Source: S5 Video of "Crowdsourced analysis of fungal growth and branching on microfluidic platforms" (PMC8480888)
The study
In a collaborative competition, labs grew filamentous fungi in identical microfluidic devices and filmed them on identical small automated microscopes, to compare growth speed, branching and the way hyphae navigate straight channels and three maze designs (honeycomb, square, boomerang).

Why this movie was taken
It shows wild-type Trametes versicolor, a wood-growing basidiomycete, in the boomerang maze. This maze is an open space with embedded angular obstacles designed to trap hyphae, which must turn by more than 90 degrees to get free. Hyphal fragments were loaded in YM medium and incubated at 30°C for 16-20 h before recording. Single panel, greyscale, no fluorescent marker described. In this view the maze lies on its side, with fungus already in the area at the left edge; other channels of the device are also visible. One image every 15 min; the printed clock runs from 00:00 to 08:00, read here as hours:minutes (the caption says minutes, but 33 frames at 15 min fit 8 h). Time zero is when the hypha enters the maze. No scale bar; the paper gives the straight channels as 10 µm wide.

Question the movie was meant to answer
How do the hyphae grow, turn and branch among the obstacles, and do they reach the exit, and when?

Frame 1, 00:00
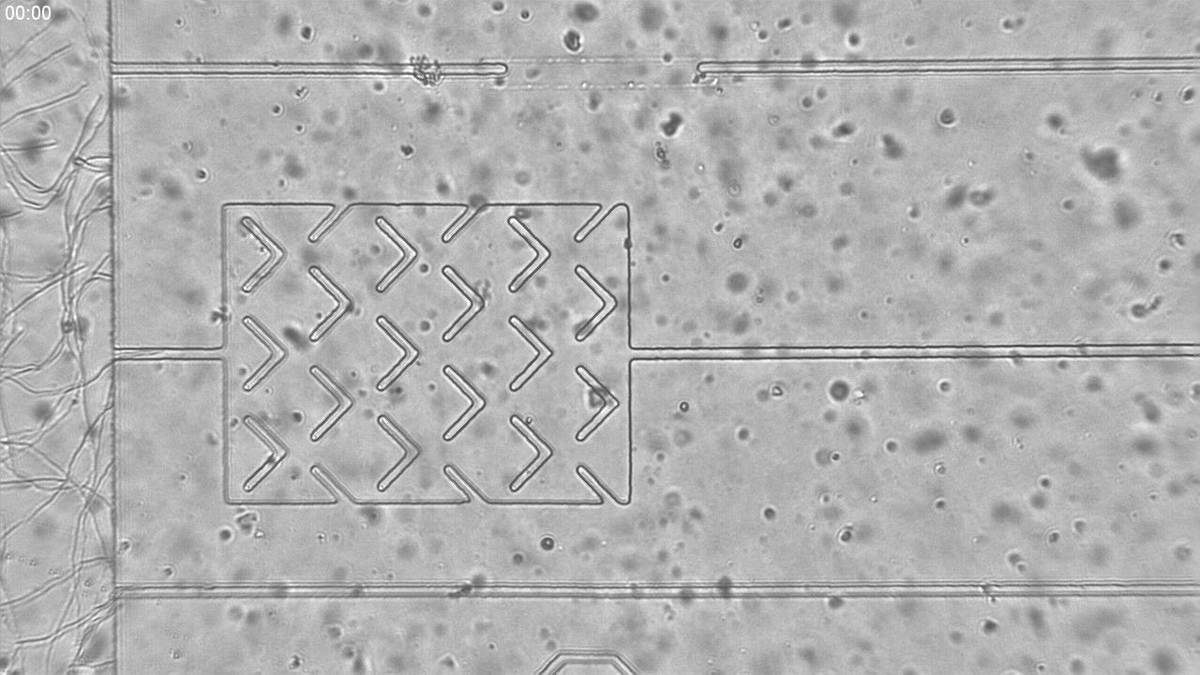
The organism is a mycelium of *Trametes versicolor*, a network of tubular hyphae that lengthen only at their tips. In filamentous fungi generally, turgor stretches the soft apical wall while vesicles, gathered at a Spitzenkörper just behind the apex, deliver membrane and the enzymes that build chitin and glucan. The wall behind the tip stiffens, so a hypha's path stays recorded in its shape, and a new direction needs either a bending apex or a new polarity site, a branch. In nature this lets the fungus thread through wood.

The maze tests how that machinery handles obstruction. Each V opens toward the entrance, so a hypha heading for the exit runs into a pocket it can leave only by turning back past 90 degrees or by branching.

At time zero the colony is already established: long, curved, crossing hyphae fill the loading area, and several run along its wall, probably guided by contact. One or two hyphae have entered the short entrance channel, and the leading tip appears to lie about halfway along it, roughly 50 µm in. The maze holds no recognisable hypha, so whatever grows there later should come through this single inlet. Scattered specks look like debris, not fungus.

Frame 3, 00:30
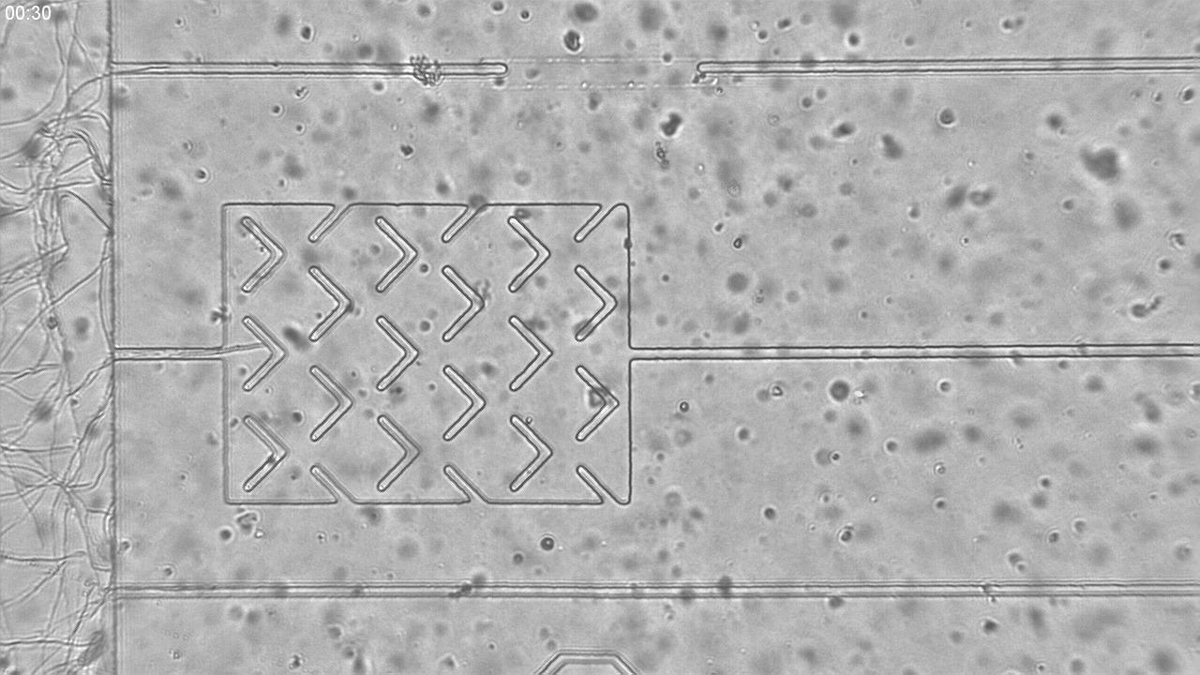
The leading hypha has left the inlet and run straight into the first trap. At 00:15 its tip had just reached the channel mouth, after about 55 µm of growth in 15 min. By 00:30 a single unbranched hypha crosses the open gap and ends at the inner face of the V opposite the inlet, on one arm close to its corner. Scaled to a 10 µm channel, that is another 45 µm or so in 15 min, about 3 µm/min and perhaps more if it arrived early. It holds the slight tilt it had inside the channel, as if the apex keeps its growth axis while nothing obstructs it. Whether the tip will slide along the arm or stall and branch is not yet visible.

Behind it, the inlet seems to hold more than one hypha, and another has entered the neighbouring channel. The loading-area mycelium is denser, and several hyphae bow or hook against its wall, probably because blocked tips keep extending and buckle their flexible shafts.

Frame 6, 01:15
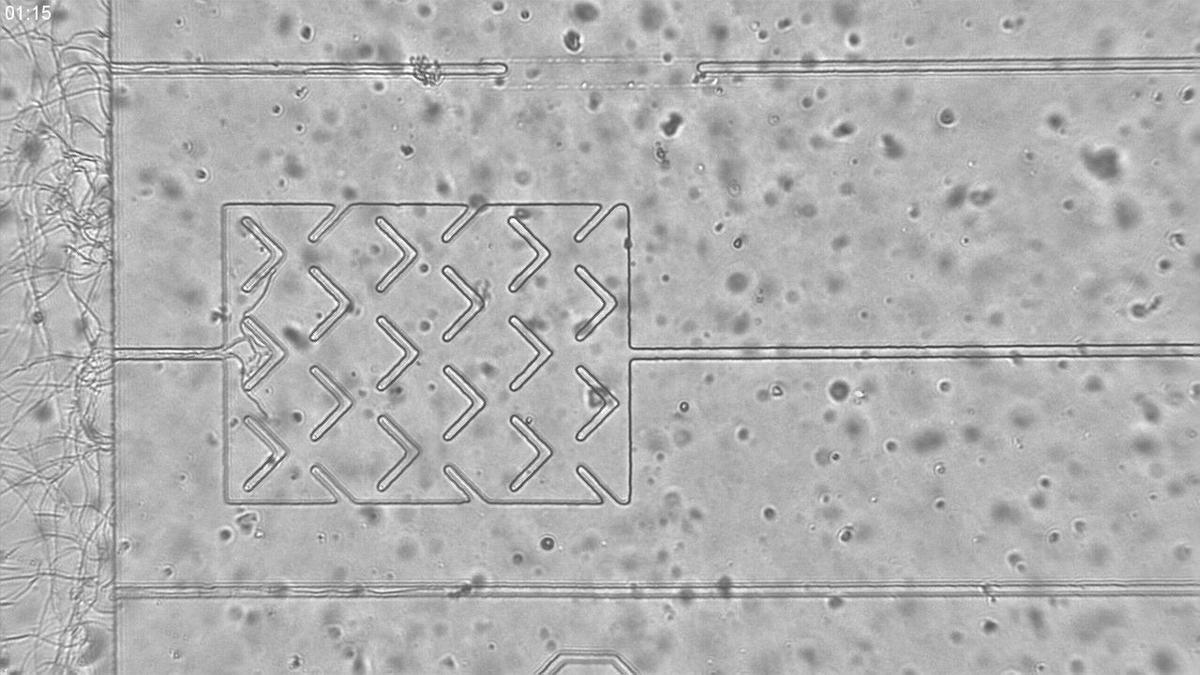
The fungus has escaped the first trap on both sides, apparently by deflection plus added tips. By 00:45 the leading hypha has turned along the arm it struck toward the corner, while its once-straight shaft bows sideways. This suggests the blocked apex kept extending, pushing back on its flexible shaft until it could slide along the wall. A second hypha is also at the inlet mouth.

By 01:00 several hyphae or branches crowd the pocket, some lying along its arms, and a short tip shows just past one arm's free end. By 01:15 that tip has crossed to the outer face of the neighbouring V and follows it toward the vertex, about 50 µm in 15 min, or 3 µm/min. Another has passed the opposite arm's end and reached the next V. New branches cannot be separated from later arrivals here, nor can each escape path be traced through the tangle.

Loading-area hyphae are also coiling more densely against their wall, supporting continued extension of blocked tips.

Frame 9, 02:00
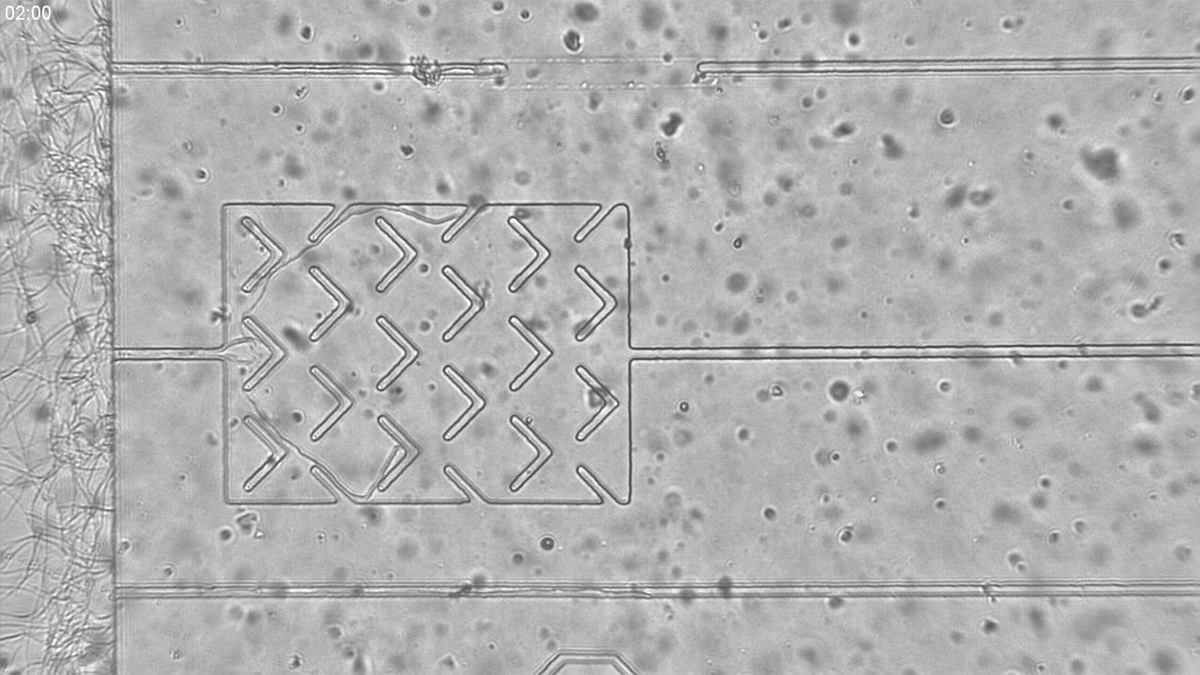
Two leading hyphae now carry the fungus roughly halfway to the exit, one along each side of the maze, each growing at roughly 3.5-5 µm/min with no visible side branch. Supply from the older mycelium probably sustains these tips, and apical dominance may suppress branching behind them.

Both tips slide along the outer face of a V and, at its vertex, keep that heading across open space instead of rounding the corner. Directional memory, probably a Spitzenkörper holding its position, carries them outward, away from the central exit. By 02:00 the upper hypha has been deflected along the side wall and back off it, ending near the next wall-attached obstacle.

The lower tip reaches a V's free end at 01:45, then enters its pocket by 02:00. Its shaft now bows onto the side wall, again suggesting that a resisted tip pushes backward.

Hyphae in the first pocket look fainter, perhaps through vacuolation as cytoplasm moves forward, though focus could explain this.

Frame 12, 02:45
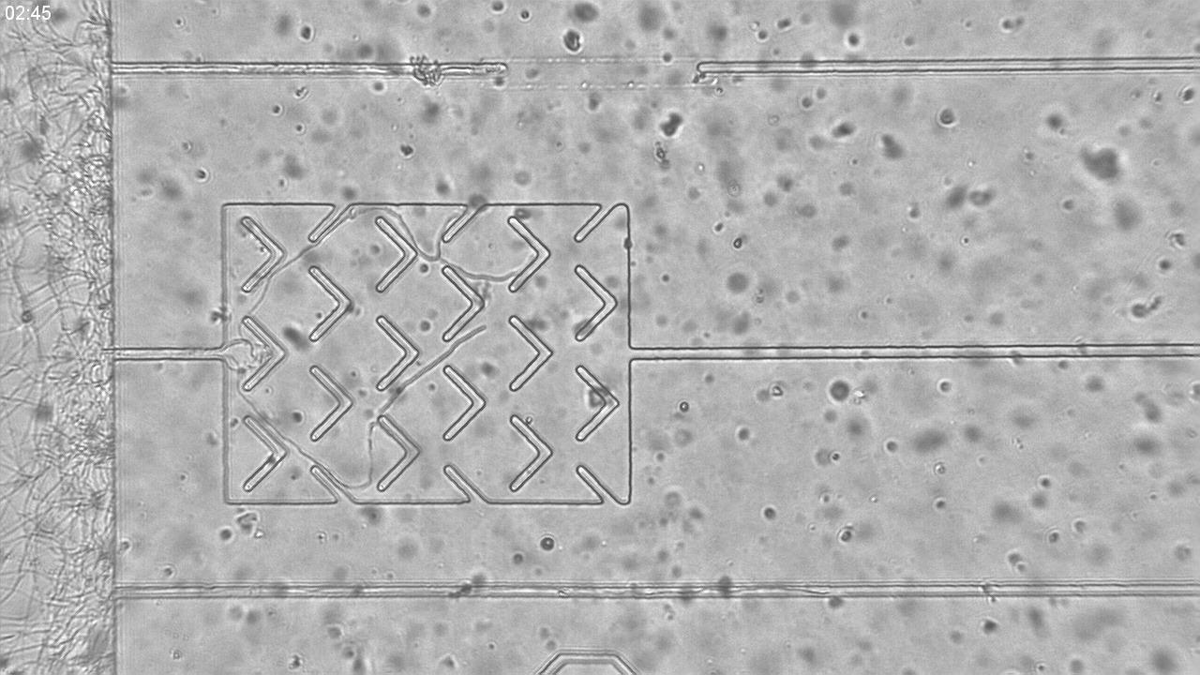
Growth from both leading hyphae has left the traps by the same apparent means: the apex stays blocked, its still-extending shaft buckles, and a branch grows from the bend. In the lower pocket, by 02:15 the shaft bows back over the V's free end while the original limb still lies along the arm to the corner, and a new tip already projects from the bend into open space. The upper hypha, its apex held between the side wall and the wall-attached obstacle, buckles into a U. A bud at the U's bend by 02:15 grows out and enters the next pocket by 02:45.

In both places the old limb remains attached, so the path forks: these are new polarity sites, not apices that turned round. Branching several hyphal diameters behind the leading apex is also reported in another wood-decay basidiomycete, *Pycnoporus cinnabarinus* [PMC12109565].

The lower branch advances at about 4 µm/min and the upper at about 3. The lower one passes the neighbouring V on a nearly straight heading and has crossed the midline by 02:45. Directional memory, which earlier took growth outward, now carries it across the exit's line toward the opposite side. Neither has reached the exit.

Coils are thickening in the first pocket, which weakens my suggestion that it was being emptied of cytoplasm.

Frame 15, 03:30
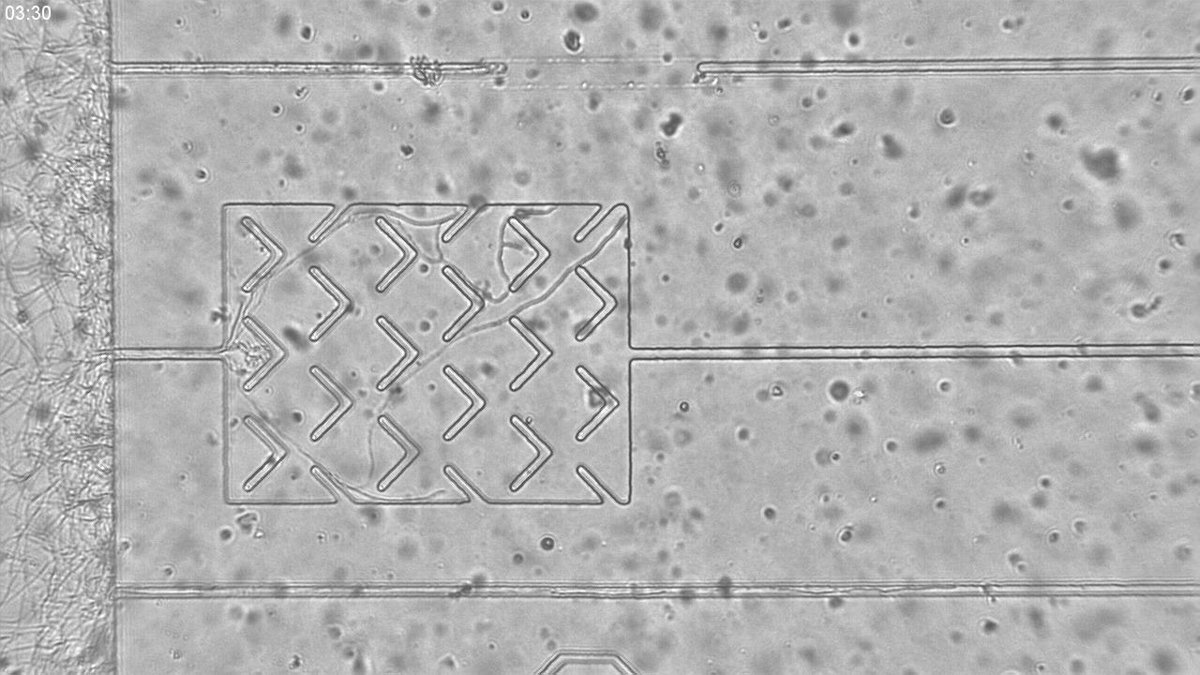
The fastest hypha has crossed the whole maze but missed the exit. The lower leader's branch held its heading, past a last-row V's free end, at about 3.5-4.5 µm/min, and by 03:30 its tip lies in the corner where side and end walls meet. Directional memory has served speed, not exit-finding, and the corner now traps it.

The other leader repeats its earlier escape. By 03:00 its apex is pinned at the V's corner and its shaft has bowed back toward the entrance. By 03:15 new growth from the bend has reached the V's free end, and by 03:30 it rounds it and follows the side wall. The old limb persists as a stub joined to the bend, so a branch has again replaced the stalled apex.

Behind them, extra hyphae now run along both side walls, as branches or followers, so any apical dominance is weakening or distance-limited. By 03:30 new growth also turns sharply at the inlet mouth and bypasses the first pocket, perhaps because its packed coils deflect arriving tips.

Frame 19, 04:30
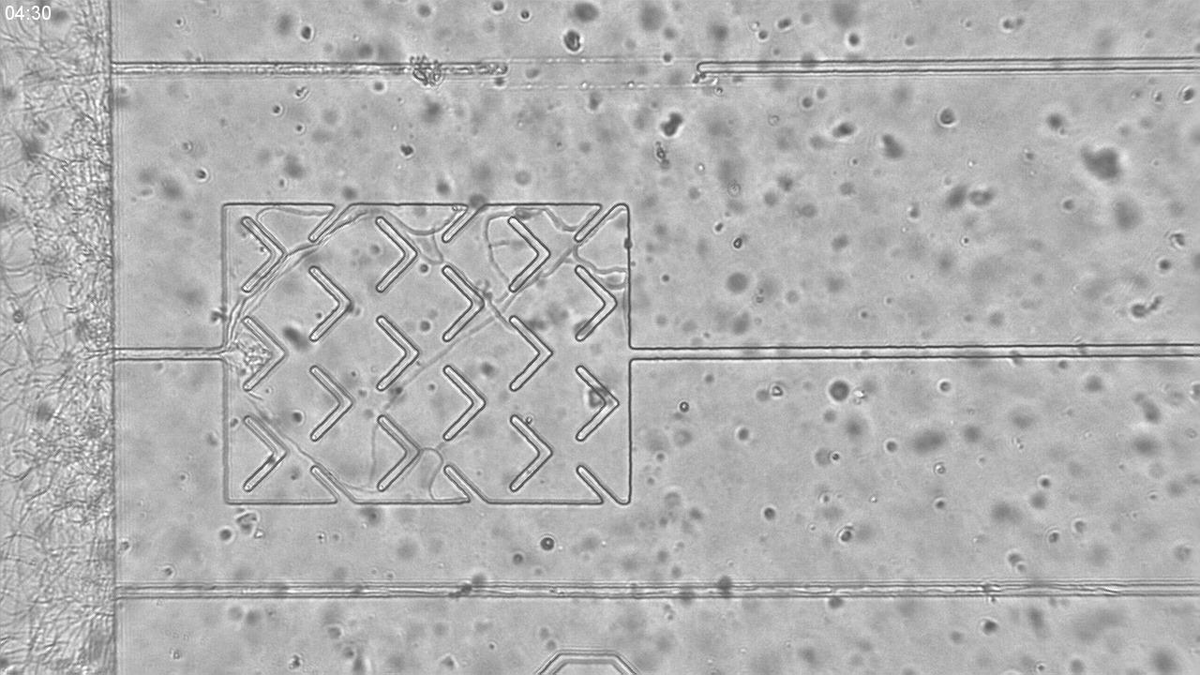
A branch from the trapped leader is about to reach the exit. The corner-trapped hypha keeps elongating: by 03:45 its shaft buckles onto the end wall, and by 04:00 a bend is pressed between that wall and the nearest last-row V. At 04:15 a short new tip projects from this bend along the end wall. By 04:30 it has run past the V's vertex to within roughly 15 µm of the exit mouth, while the original apex is still in the corner. Its course along the wall is probably contact guidance.

The second leader follows the side wall into the wedge behind the last attached obstacle by 04:00. Its tip stays there, and by 04:30 its shaft has bowed off the wall.

The same buckling recurs elsewhere. The hypha on the opposite side loops back after its tip enters a wall-obstacle wedge, and a branch leaves the loop by 04:15. A new hypha, probably a branch near a first-row V's vertex, reaches the side wall by 04:00, turns into a wedge, and bows toward the entrance.

By 04:30 another hypha passes a mid-maze V's vertex on a heading toward the midline, consistent with directional memory. The thickening inlet bundle suggests continued supply and more followers.

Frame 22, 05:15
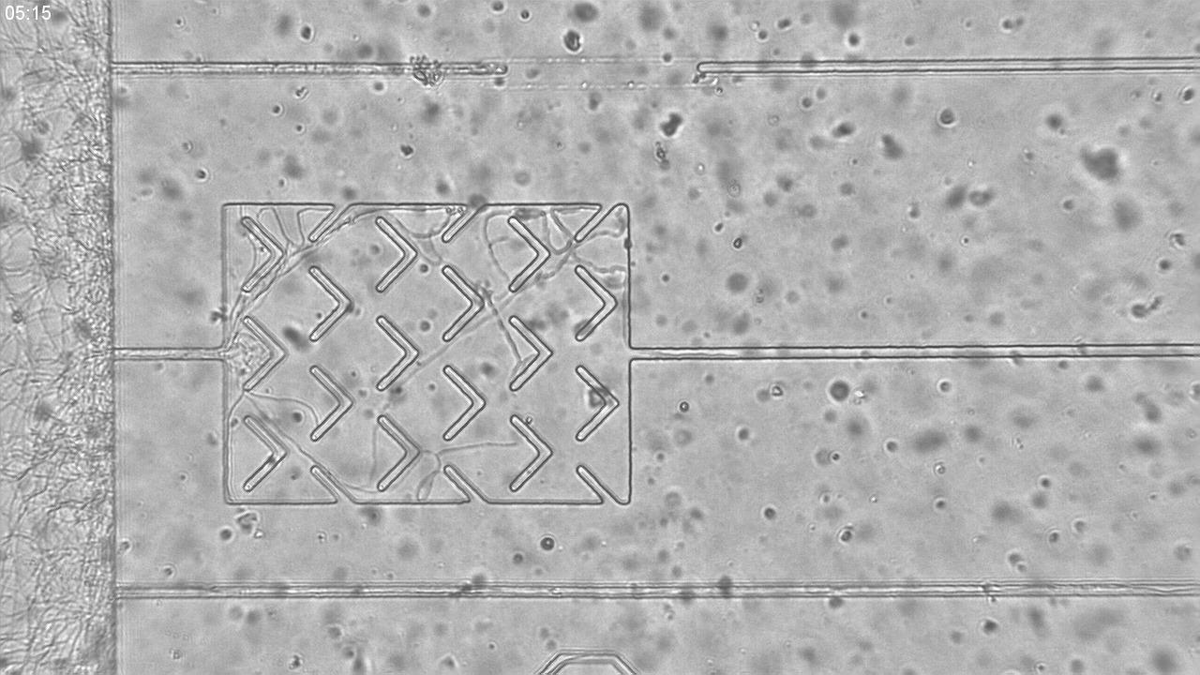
The fungus has found the exit. By 04:45 the branch following the end wall has turned into the channel mouth and lies about 20 µm inside; by 05:15 its tip is about 105 µm in, growing at nearly 3 µm/min. The strand runs unbroken back along the end wall to the buckled shaft, so a branch behind a trapped apex, probably guided by wall contact rather than directional memory, solved the maze.

Meanwhile trailing hyphae multiply, so apical dominance does not hold growth to a few leaders. At the free end of the first pocket's arm, two hyphae emerge by 04:45. One turns back, meets the entrance wall and follows it away from the inlet. The other crosses open space and by 05:15 is deflected along the inside of the next V. Their origins are hidden in the coils. On the opposite side, several new strands span the gap between the first-row V and the side wall, and one arcs inside that V's pocket.

The hypha heading for the midline enters the V directly in line with the exit, another case of directional memory delivering a tip to a trap. By 05:15 its path forks there: one limb stays in the corner and a new one has just passed the free end. The branch from the looped side-wall hypha crosses to the next V more slowly, at little over 1 µm/min.

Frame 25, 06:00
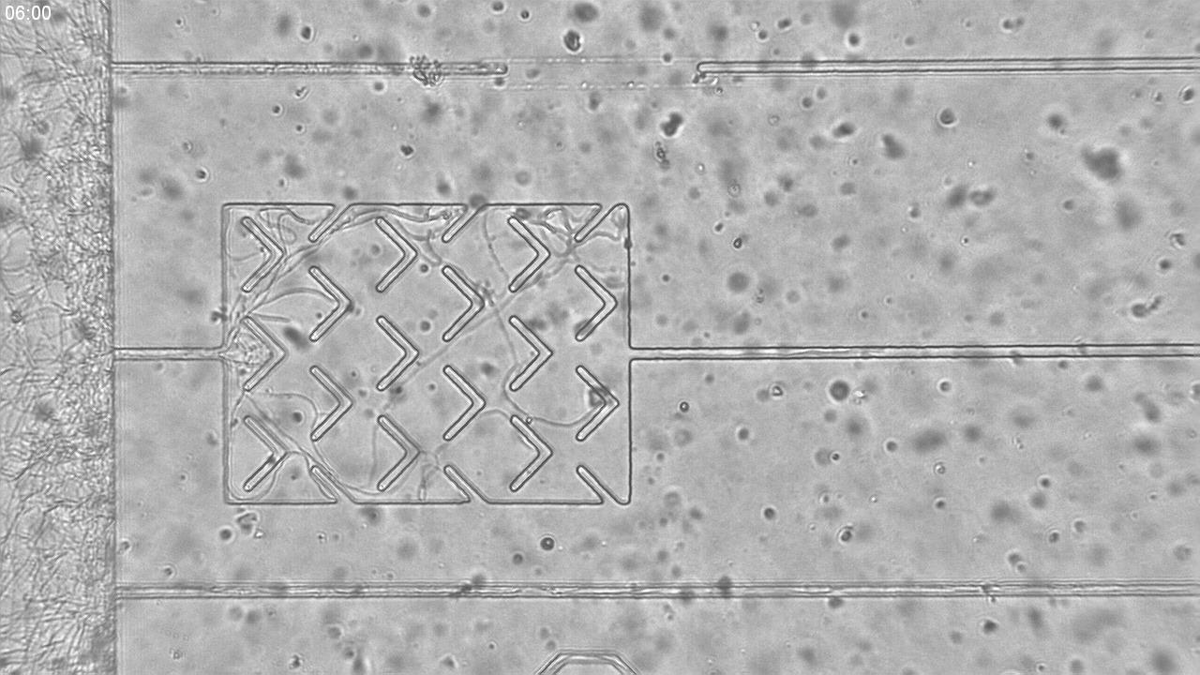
The hypha in the exit channel keeps extending, and no follower is resolved beside it. From 05:15 to 06:00 its tip goes from about 105 to 255 µm inside, roughly 3.3 µm/min, slightly faster than when it entered. With walls on both sides, the apex has little choice but to go forward, so its growth becomes distance rather than folds. The strand feeding it still follows the end wall from the buckled leader, suggesting that older, trapped growth sustains it.

In the V before the exit, the limb that passed the free end crosses open space by 05:30 and meets a last-row pocket by 05:45. The older limb remains joined at the bend and fades by 06:00, so a side branch has replaced another stalled apex, perhaps as cytoplasm is withdrawn from the abandoned limb. The probable branch beside it bows toward the midline by 06:00, as if its blocked tip were lifting it past the next V; where the two cross, their paths cannot be separated.

Near the inlet, a fresh hypha reaches a second-row V, and strands thicken along both sides. The hypha that followed the entrance wall has turned the corner, entered a side-wall wedge and bowed back. Exploration therefore continues after an exit is found.

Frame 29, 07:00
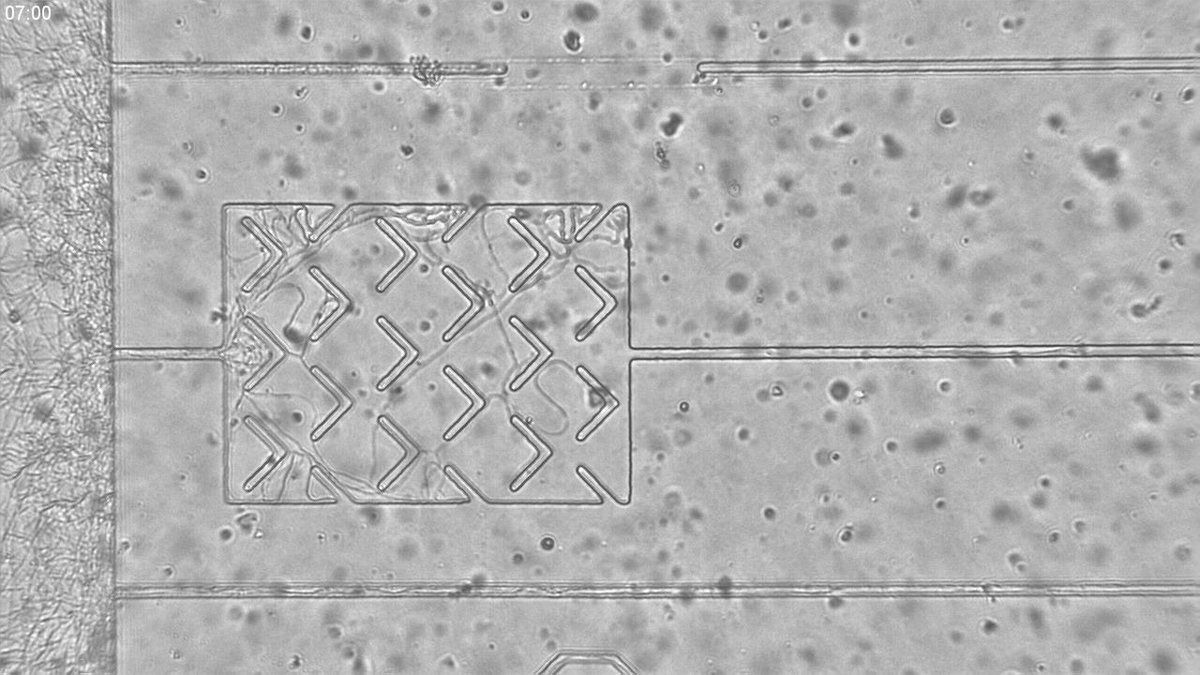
Blocked hyphae now show directly how a stalled apex works against its own shaft: extension continues while the tip is pinned, so the tube buckles. Near the inlet, two hyphae strike a second-row V by 06:15. By 06:30 one has kinked inside the pocket; by 07:00 its shaft bows back toward the entrance, with more growth packed along the arms. The other, which hit the lower arm, sags onto the first-row V's vertex by 06:45. By 07:00 its path forks near that vertex: the old limb still leads to the pocket, and a new one reaches the next V's free end, so this is most likely a branch from the bend.

In the side-wall wedges, repeated buckling folds hyphae into tight zigzags. The hypha in the last-row pocket likewise goes from a shallow curve to an S-shaped loop by 07:00, with no escape visible. Turgor-driven extension thus persists without escape, at a cost in wall material.

The hypha in the exit channel makes the contrast: free to advance, its tip reaches about 460 µm inside by 07:00, at roughly 3.4 µm/min. Even so, much new growth goes into traps, so one success does not visibly redirect the colony.

